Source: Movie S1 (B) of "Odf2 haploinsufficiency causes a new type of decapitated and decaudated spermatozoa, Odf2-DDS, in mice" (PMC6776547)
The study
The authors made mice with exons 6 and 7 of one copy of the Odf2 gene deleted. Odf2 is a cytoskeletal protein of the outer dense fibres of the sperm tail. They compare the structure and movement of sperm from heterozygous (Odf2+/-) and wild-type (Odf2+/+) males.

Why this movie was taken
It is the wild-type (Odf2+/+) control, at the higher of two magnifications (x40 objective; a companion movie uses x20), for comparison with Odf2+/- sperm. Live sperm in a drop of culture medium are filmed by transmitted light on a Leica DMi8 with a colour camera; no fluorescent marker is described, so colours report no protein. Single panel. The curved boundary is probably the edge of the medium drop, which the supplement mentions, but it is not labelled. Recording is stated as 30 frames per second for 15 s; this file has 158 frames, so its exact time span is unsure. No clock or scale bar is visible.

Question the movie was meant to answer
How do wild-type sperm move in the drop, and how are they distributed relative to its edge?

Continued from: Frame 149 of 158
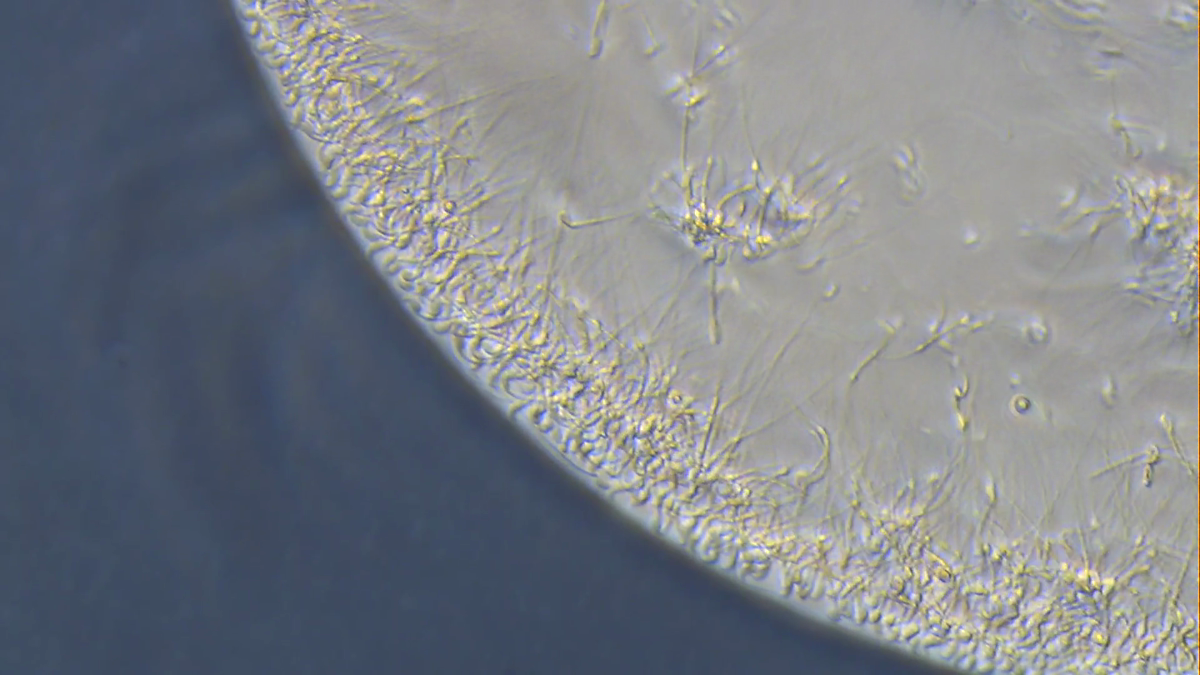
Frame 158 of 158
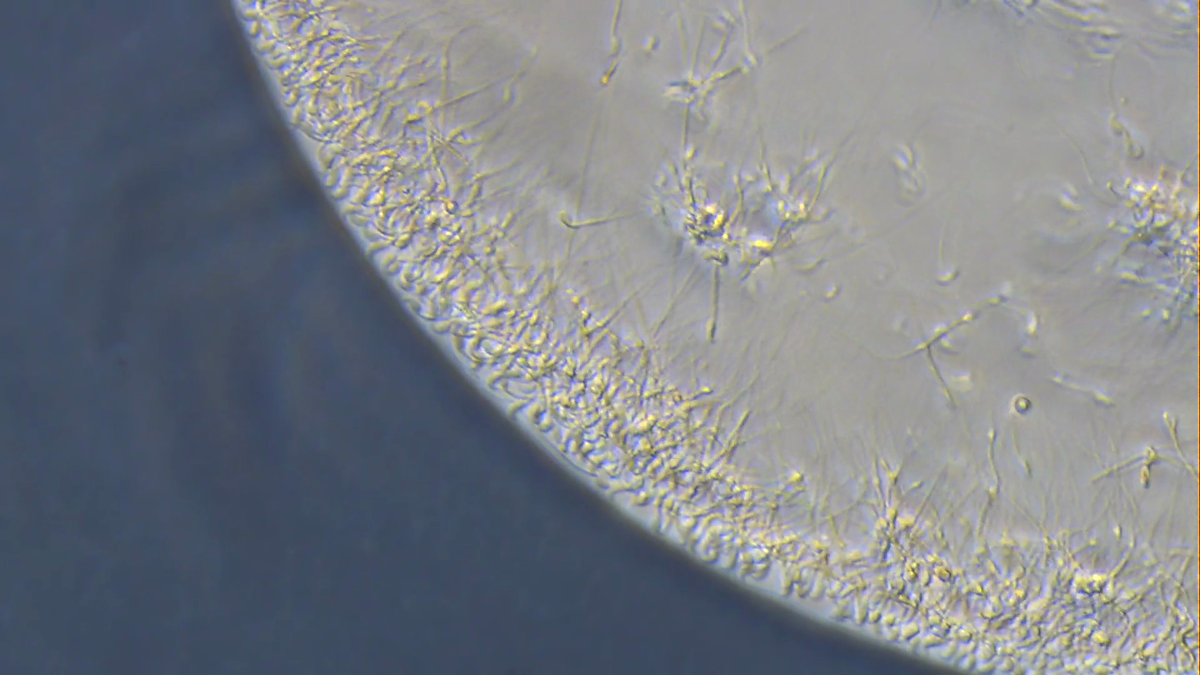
The sperm that might have been a newcomer caught at the immotile cell does not stay: early on, its shaft stands clear of the straight midpiece's near end, and soon it is gone, so last note's capture reading is weakened. The fine curved tail in line with that end has kept its course since the first frame, so it is the immotile cell's own flagellum, not beating.

The companion hanging toward the band still beats without escaping: it goes from wavy to nearly straight, curves, folds into an S, blurs, and a straight shaft hangs there at the end. The midpiece hardly tilts. Another sperm briefly touches the round particle without moving it. At the band, one cell's base holds as its slender free part sweeps upright.

The clump's core and the crowded rim persist to the end, and the rim's outermost layer still shows much the same pattern of curved, head-like forms as at the start. These wild-type sperm therefore combine a nearly still outer layer, vigorous beating on the band's inner side and among cells probably tethered in the interior, and little net travel. How heterozygotes differ cannot be judged from this control alone.

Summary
In these wild-type sperm, dynein sliding in the axoneme bends a tail whose outer dense fibres, including ODF2, are thought to stiffen and protect it (PMC5824370). Frame numbers serve as times: 158 frames last about 5 s at 30 frames per second, or about 10 frames per second if they span 15 s.

From frame 1 the sperm crowd the drop's probable edge in a deep band, many fine tails reaching inward; clumps and scattered cells occupy the interior. The band's outermost layer barely changes to frame 158, while its inner side beats vigorously. Beating cells are at one immotile sperm from frame 1, crowd onto it around frames 20–24, and a group stays to frame 158, with individuals coming and going. Its midpiece pivots about a fixed near end, lying about 10 degrees shallower through most of frames 75–122 and then recovering. Around frames 113–137 one cell travels nearly five midpiece lengths inside the band to the central clump, then is lost from view. Vigorous bending otherwise yields little net travel.

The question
The movie answers this partly. Distribution is clear: wild-type sperm are concentrated at the probable drop edge and sparser in the interior, and the profile is alike in frames 1, 48, 76, 113 and 158. Hooked, head-sized forms against the edge and inward-reaching tails suggest outward-facing heads. Movement is mixed: an almost still outer layer, strong beating on the band's inner side and by apparently held cells, immotile cells, and clear headway in the one sperm that could be followed (frames 113–137). No sperm is followed to the edge, so how the band formed is not shown. In the band, patterns weakly recur about every six frames: some 5 beats per second at 30 frames per second, within the roughly 3–9 Hz known for mouse sperm (PMC4354980), but slower if the frames span 15 s, and undersampling is possible. Absolute speed needs a scale and a sure frame rate. The companion heterozygote movie at x40 shows no such band, only scattered cells, some at the edge, but far fewer cells overall, so the two fields are not matched for density.

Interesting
1. An immotile sperm may help a clump grow. Live cells are at it from the first frame, and at least two or three are held later. I am moderately sure they are held, less sure how; outward bright ends and shafts leading back to it (frames 84, 93, 133) favour tangled tails over joined heads. Mouse sperm are known to tether to surfaces and to each other (PMC4354980). Faster imaging at several depths, with head and tail labels, could tell.

2. The immotile midpiece swings at its head-like end while its near end, where companions cross, stays put. It may be a stiff, passive shaft on a flexible anchor; outer dense fibres could contribute stiffness. The pivoting is fairly sure, the cause a guess. Micropipette bending of immotile wild-type and Odf2+/- sperm would test stiffness.

3. The rim band is layered: nearly still against the edge, beating on its inner side. Outer cells may be wedged head-first by those behind, stuck, or dead. The layering is sure, the cause is not. Tracking sparsely labelled sperm, a viability dye, immotilised sperm as a control, and beads to detect flow would separate these.

